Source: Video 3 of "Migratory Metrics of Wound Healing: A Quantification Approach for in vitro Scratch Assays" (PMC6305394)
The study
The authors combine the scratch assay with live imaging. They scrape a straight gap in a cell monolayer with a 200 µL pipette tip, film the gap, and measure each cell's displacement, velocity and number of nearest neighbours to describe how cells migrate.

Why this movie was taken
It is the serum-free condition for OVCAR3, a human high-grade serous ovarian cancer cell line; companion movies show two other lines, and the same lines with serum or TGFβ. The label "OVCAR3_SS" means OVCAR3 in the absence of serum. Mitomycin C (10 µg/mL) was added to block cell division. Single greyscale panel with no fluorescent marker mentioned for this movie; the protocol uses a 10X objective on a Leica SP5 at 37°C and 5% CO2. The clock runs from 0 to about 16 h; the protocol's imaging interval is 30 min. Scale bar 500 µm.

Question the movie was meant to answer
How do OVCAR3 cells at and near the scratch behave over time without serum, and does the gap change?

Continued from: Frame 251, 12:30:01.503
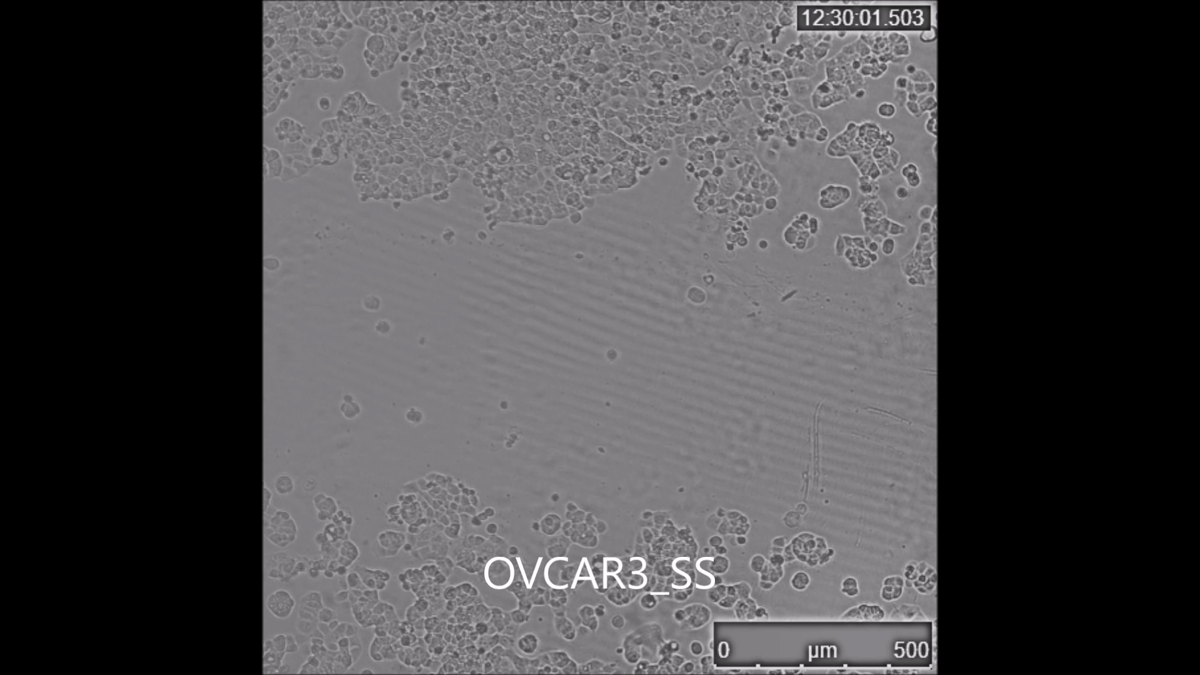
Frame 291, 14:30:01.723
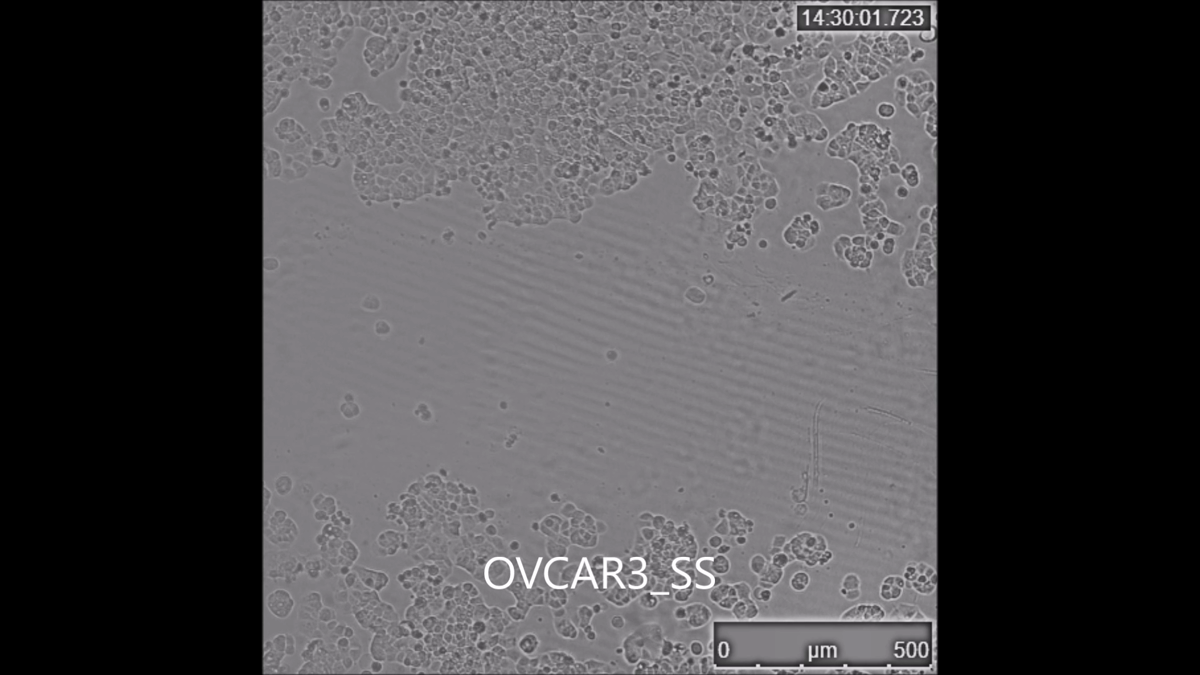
Without serum, OVCAR3 cells keep switching between compaction and spreading, and neither bank measurably advances. Beside the flanking island, the small group that had become a compact oval spreads again: by 13:30 it is broader and angular, and it stays that way with a less refractile rim. Its earlier rounding was therefore reversible, consistent with cells rebuilding adhesions to the dish after contraction.

On the opposite bank, a rounded cell and the neighbouring cluster become one continuous group, so cohesion still captures cells that touch.

The pale cell at that bank's margin, which had made no clear advance, now shifts roughly 50 µm into the gap, mostly between 13:30 and 14:00, then pauses. It may be crawling, but without a visible lamellipodium, rolling or passive displacement remains possible. Elsewhere in the gap, a small clump moves about 20 µm and becomes lobed, while a stray cell turns more angular without travelling. Individual cells can move or gain grip, but no cohesive front follows.

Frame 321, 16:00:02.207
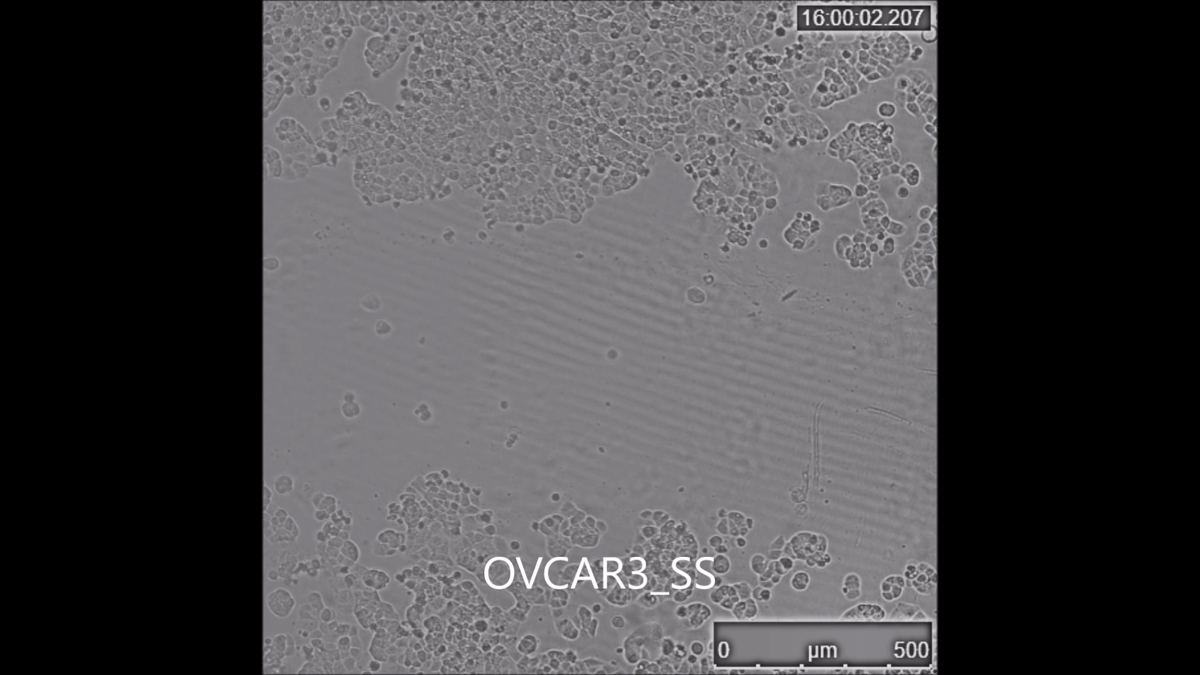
Over the final 90 minutes, the OVCAR3 cells keep remodelling locally without serum, and the gap ends essentially as wide as it began. At the gap-facing tip of the flanking island, a small dark cell becomes pointed and shifts about 10–15 µm outward by 15:30, then holds there, still beside its neighbours. The nearby rosette becomes more lobed, and on the cluster chain behind it a dark, rounded cell stands out by 16:00. That cell may have contracted or been squeezed from the cluster; its viability is unknown.

The cell that had moved into the gap from the opposite bank goes no farther, and the other stray cells stay nearly still, so that displacement did not start persistent migration.

Across 16 h, cells remain mechanically active, but brief protrusions and regrouping never add up to a coordinated front: the gap narrows by only about 3%. Serum loss is not enough to explain this, because OVCAR3 cells in the companion serum movie narrow their gap by a similar few per cent. Nor is mitomycin enough, because A4 cells, also serum-free and treated with it, close a narrower gap of about 440 µm in roughly 10 h. A low intrinsic tendency of OVCAR3 to migrate fits best, as reported for this line in other scratch assays (PMC4180856, PMC3065274). Whether strong cohesion or weak grip underlies it is not shown here.

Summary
OVCAR3 cells hold together through cell–cell junctions and grip the dish through adhesions. Closing a scratch requires edge cells to turn actin-driven protrusion into sustained traction. Here, without serum and with division blocked, they remain mechanically active but do not make that conversion.

At time zero, a cohesive sheet with looser islands faces a mostly clustered bank across roughly 600–700 µm of nearly bare dish. By 01:00 some cells protrude, and between 01:00 and 03:00 one stray cell moves about 150 µm toward the sheet's bank, then stops for good. An island tip tightens by 03:00 and loosens by 06:30. Some clusters compact around 08:30, and one small group rounds by 12:00, then spreads again by 13:30. These reversals suggest that contraction, cohesion and grip trade off within hours.

Behind the sheet's margin, a bare hole about 45 by 80 µm shrinks steadily and closes by about 09:00, and gaps among the flanking islands partly fill. The gap-facing margins stay essentially where they began, so reorganisation consolidates the tissue without extending it.

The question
Largely answered. Near the scratch, cells reshape, protrude briefly, merge and compact; in the gap, a few shift and then stall. From 02:00 to 16:00 the gap narrows by only about 3%, roughly 20 µm of 690, and cells in the sheet mostly shift just a few micrometres per hour. That part is clear.

Serum loss alone does not explain it: in the companion serum movie OVCAR3 narrows its gap by a similar few per cent. Mitomycin alone does not either: serum-free, mitomycin-treated A4 cells close a gap of about 440 µm in roughly 10 h. This points to low intrinsic migration in OVCAR3. In other work most of an OVCAR3 scratch stayed bare for 72 h in low serum (PMC4180856), and control OVCAR3 cells failed to repair one in 24 h with or without serum (PMC3065274). Strong cohesion and weak adhesion both remain possible causes. Each condition is one field with its own starting layer, and unlabelled cells sampled every 30 min leave identities, viability and crawling versus rolling uncertain.

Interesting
First, cells seal a hole inside the sheet while the edge stays still. Serum-free cells may cover bare dish more readily where neighbours surround them, by rim contraction, spreading or both. I am confident of the closure, but not of its cause. Nuclear tracking with actin and E-cadherin imaging, and myosin or cadherin blockade, would separate these.

Second, small dark, rounded bodies seem more conspicuous on the sheet and opposite bank late in the movie. They could be extruded, dying or merely contracted cells. Confidence is low to moderate for the increase, since counts depend on how dark a body must be and the flanking islands show no clear rise, and low for identity. Caspase and membrane-permeability dyes, with and without mitomycin and serum, would test this.

Third, stray cells move in bursts. The largest covered nearly 70 µm in 30 min (01:00–01:30), fast for an epithelial cell with no visible lamellipodium, so rolling or drifting is at least as likely as crawling. Confidence is low. One-minute imaging with an actin reporter, and fibronectin-coated dishes, would distinguish crawling from poor attachment.

